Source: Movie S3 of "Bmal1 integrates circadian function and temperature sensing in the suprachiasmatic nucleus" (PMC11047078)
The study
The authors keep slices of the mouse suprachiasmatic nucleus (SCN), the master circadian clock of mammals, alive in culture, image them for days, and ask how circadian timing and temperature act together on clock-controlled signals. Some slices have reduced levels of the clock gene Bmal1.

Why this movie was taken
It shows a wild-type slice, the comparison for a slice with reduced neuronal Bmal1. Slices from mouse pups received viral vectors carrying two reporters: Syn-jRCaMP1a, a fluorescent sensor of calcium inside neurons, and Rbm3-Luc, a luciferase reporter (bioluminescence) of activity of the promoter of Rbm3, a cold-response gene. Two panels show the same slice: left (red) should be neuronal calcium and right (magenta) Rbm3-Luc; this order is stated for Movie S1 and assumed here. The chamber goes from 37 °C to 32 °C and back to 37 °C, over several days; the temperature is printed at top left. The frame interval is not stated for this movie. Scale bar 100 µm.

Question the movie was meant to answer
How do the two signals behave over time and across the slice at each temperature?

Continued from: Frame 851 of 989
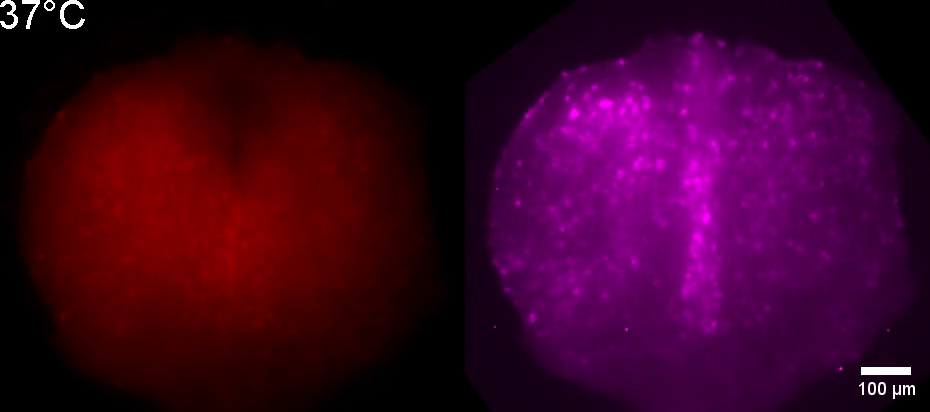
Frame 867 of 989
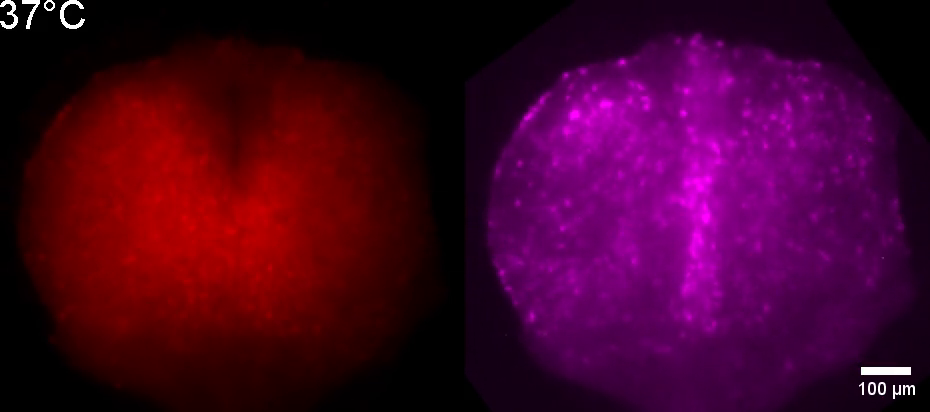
SCN neurons enter the next activity phase of the clock while luciferase left from the last Rbm3 burst is still being lost. Neuronal calcium rises slowly from frame 851, then faster from about 857, most strongly in ventral neurons beside the midline and in the core of the brighter nucleus. It is still rising at 867, as expected if the crest near 825 recurs after about 47 frames, so the clock appears to have kept its period since the suspected pause.

Rbm3-Luc in the dorsomedial cluster fades to a trough near 859–862 and only begins to recover by 867, so calcium leads again. Dorsal cells of the opposite nucleus reach their trough some four frames earlier and already exceed their level at 851. They may lead slightly, although the brighter cluster still carried more of its previous peak at 851, which would delay its apparent trough.

The midline strip turns up before either nucleus, near 851, and gains about a tenth by 867. It therefore follows the same rhythm with a small swing and perhaps a slightly earlier phase.

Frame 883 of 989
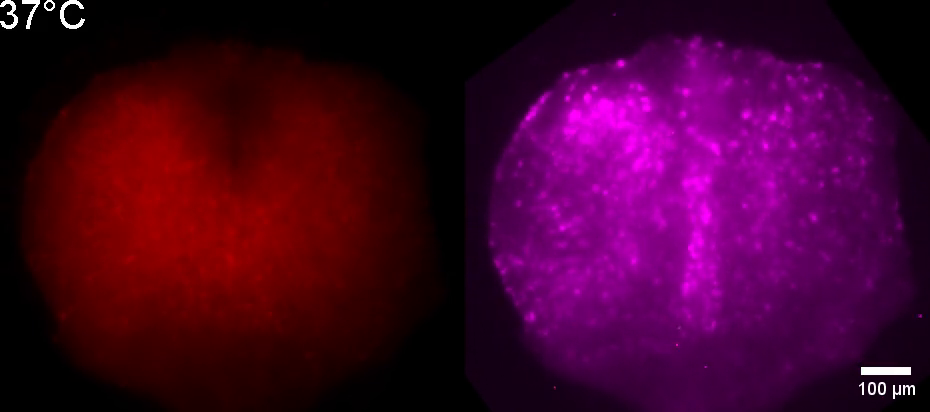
SCN neurons pass their daily calcium peak and begin to quieten while luciferase from a new burst of Rbm3 promoter activity builds up to its own peak. Neuronal calcium crests by about frames 870–872, then falls steadily across both nuclei, on time for a clock of about 47 frames. Ventral neurons beside the midline lose their calcium fastest, whereas the lateral parts and the core of the brighter nucleus hold it longer, as in the cold, although stronger sensor expression there could contribute.

Rbm3-Luc rises fastest between about 865 and 873, peaks near 877 in the opposite nucleus and near 880 in the dorsomedial cluster, and is level or slipping by 883. Within the cluster the glow extends medially toward the midline only about a frame after its dorsal part, too small a difference to show a phase wave. The opposite nucleus rises by about a third dorsally, turning down first. The midline strip follows with a smaller swing, rising until about 876 and then falling back, so the surge belongs mainly to the rhythmic nuclei.

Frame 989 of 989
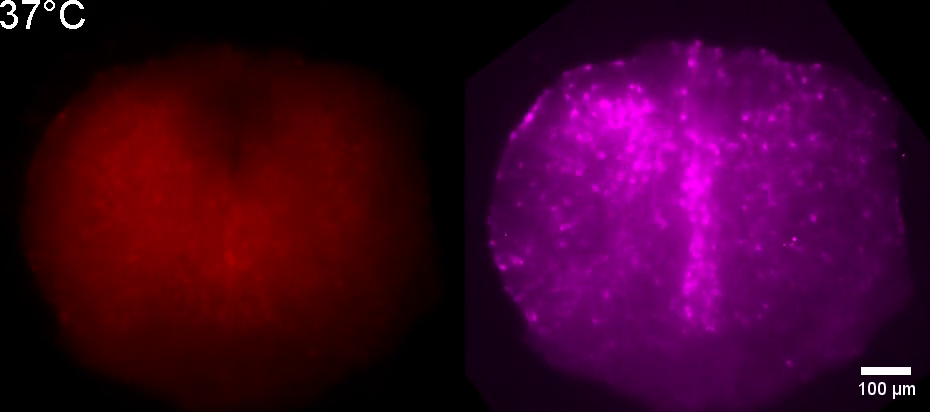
SCN cells complete about two more cycles at 37 °C and end still rhythmic, with the clock's period apparently unchanged by its time in the cold. In the latest cycle, neuronal calcium leaves its low near frame 941, crests near 966, about 95 frames after the crest at 870–872, and has mostly fallen by 983. Dorsomedial Rbm3-Luc reaches its trough near 951, surges to the display limit at 971–977 and breaks back into single cells by 989. Its peak lasts beyond the calcium crest, as expected if luciferase outlives the transcriptional burst. The opposite nucleus peaks slightly earlier.

The midline cells take part too. Both parts of the strip brighten from about 950, reach half their rise some four frames before the dorsomedial cluster, and dim again by 989. Scattered light alone is therefore unlikely, and they probably have a weak rhythm of their own, with less than half the relative swing of the nuclei. The lower strip's peaks grow over these two cycles despite constant warmth, and dorsomedial peaks grow as well, so slow drift adds to clock input and to any cold induction. Their earlier rise cannot be credited to cold alone.

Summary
In SCN neurons, the CLOCK–BMAL1 feedback loop is known to time firing, calcium and gene expression. Here neuronal calcium and Rbm3 promoter output cycled together throughout. Calcium crests come about every 47 frames at 37 °C (frames 28–310). If a cycle is about a day, frames are about half an hour apart, the spacing used for Movie S1, and the movie lasts about 20 days. In nearly every cycle calcium crested 5–8 frames (about 3–4 h) before Rbm3-Luc and reached its trough about ten frames before, probably partly through luciferase turnover. In other SCN slices calcium led PER2 by about 4–6 h (PMC5562299).

Cooling is labelled from frame 335 and rewarming from 669. In the cold, calcium crests came about 48.5 frames apart, about 3% slower. In the first cold cycle the two crests coincided, then the usual delay returned. On rewarming, calcium crested almost on schedule near 689. Calcium dropped abruptly near 802 without a labelled temperature change, yet cycling continued to the end. Midline Rbm3-Luc cells followed mostly slow changes with a weak rhythm.

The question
The movie answers this partly. Both signals are clearly rhythmic at 37 °C (frames 1–333), at 32 °C (335–667) and after rewarming (669–989), with nearly the same period and calcium leading. Regions differ little in timing, by about one to three frames. Rbm3-Luc swings most in absolute terms in dorsomedial cells; calcium swings most beside the ventral midline.

The temperature effects are less certain. During the cold, Rbm3-Luc creeps upward: the opposite nucleus's average rises from about 78 to 100 grey levels and returns to about 85 within one warm cycle, and the upper midline nearly doubles and falls back. The nuclear rise is diffuse rather than in resolved cells. Levels cannot be compared across frame 334, where framing and background change, and altered luciferase chemistry adds to the uncertainty. In human neurons cold raises RBM3 mainly through splicing, without clear transcriptional activation (PMC10350819), so a promoter reporter may miss most induction. Without the reduced-Bmal1 slice, this movie cannot show that BMAL1 is required.

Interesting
1. Upper midline cells brighten almost continuously through the cold, lose about half that signal within some 50 frames of warming, then partly recover in warmth. They may be ventricular lining cells combining temperature, weak clock input and slow drift. Confidence in the cold response is moderate at best. Marker staining, repeated cold pulses and constant-temperature controls would test it.

2. Dorsomedial cells have the largest absolute Rbm3-Luc swing, but relative to their own level other parts of the nuclei swing about as much at baseline. Their prominence may therefore reflect expression or transduction more than stronger clock control, although saturation clips their peaks. A co-expressed constitutive reporter and unsaturated imaging would help.

3. Calcium falls abruptly near frames 334 and 802, and each time the next crest comes about 43 frames after the last instead of 47. The repeat without cooling favours a recording gap of about 2 h or handling, although handling could also shift the clock. I am fairly confident that temperature alone is not the explanation. Timestamps and sham handling would decide.

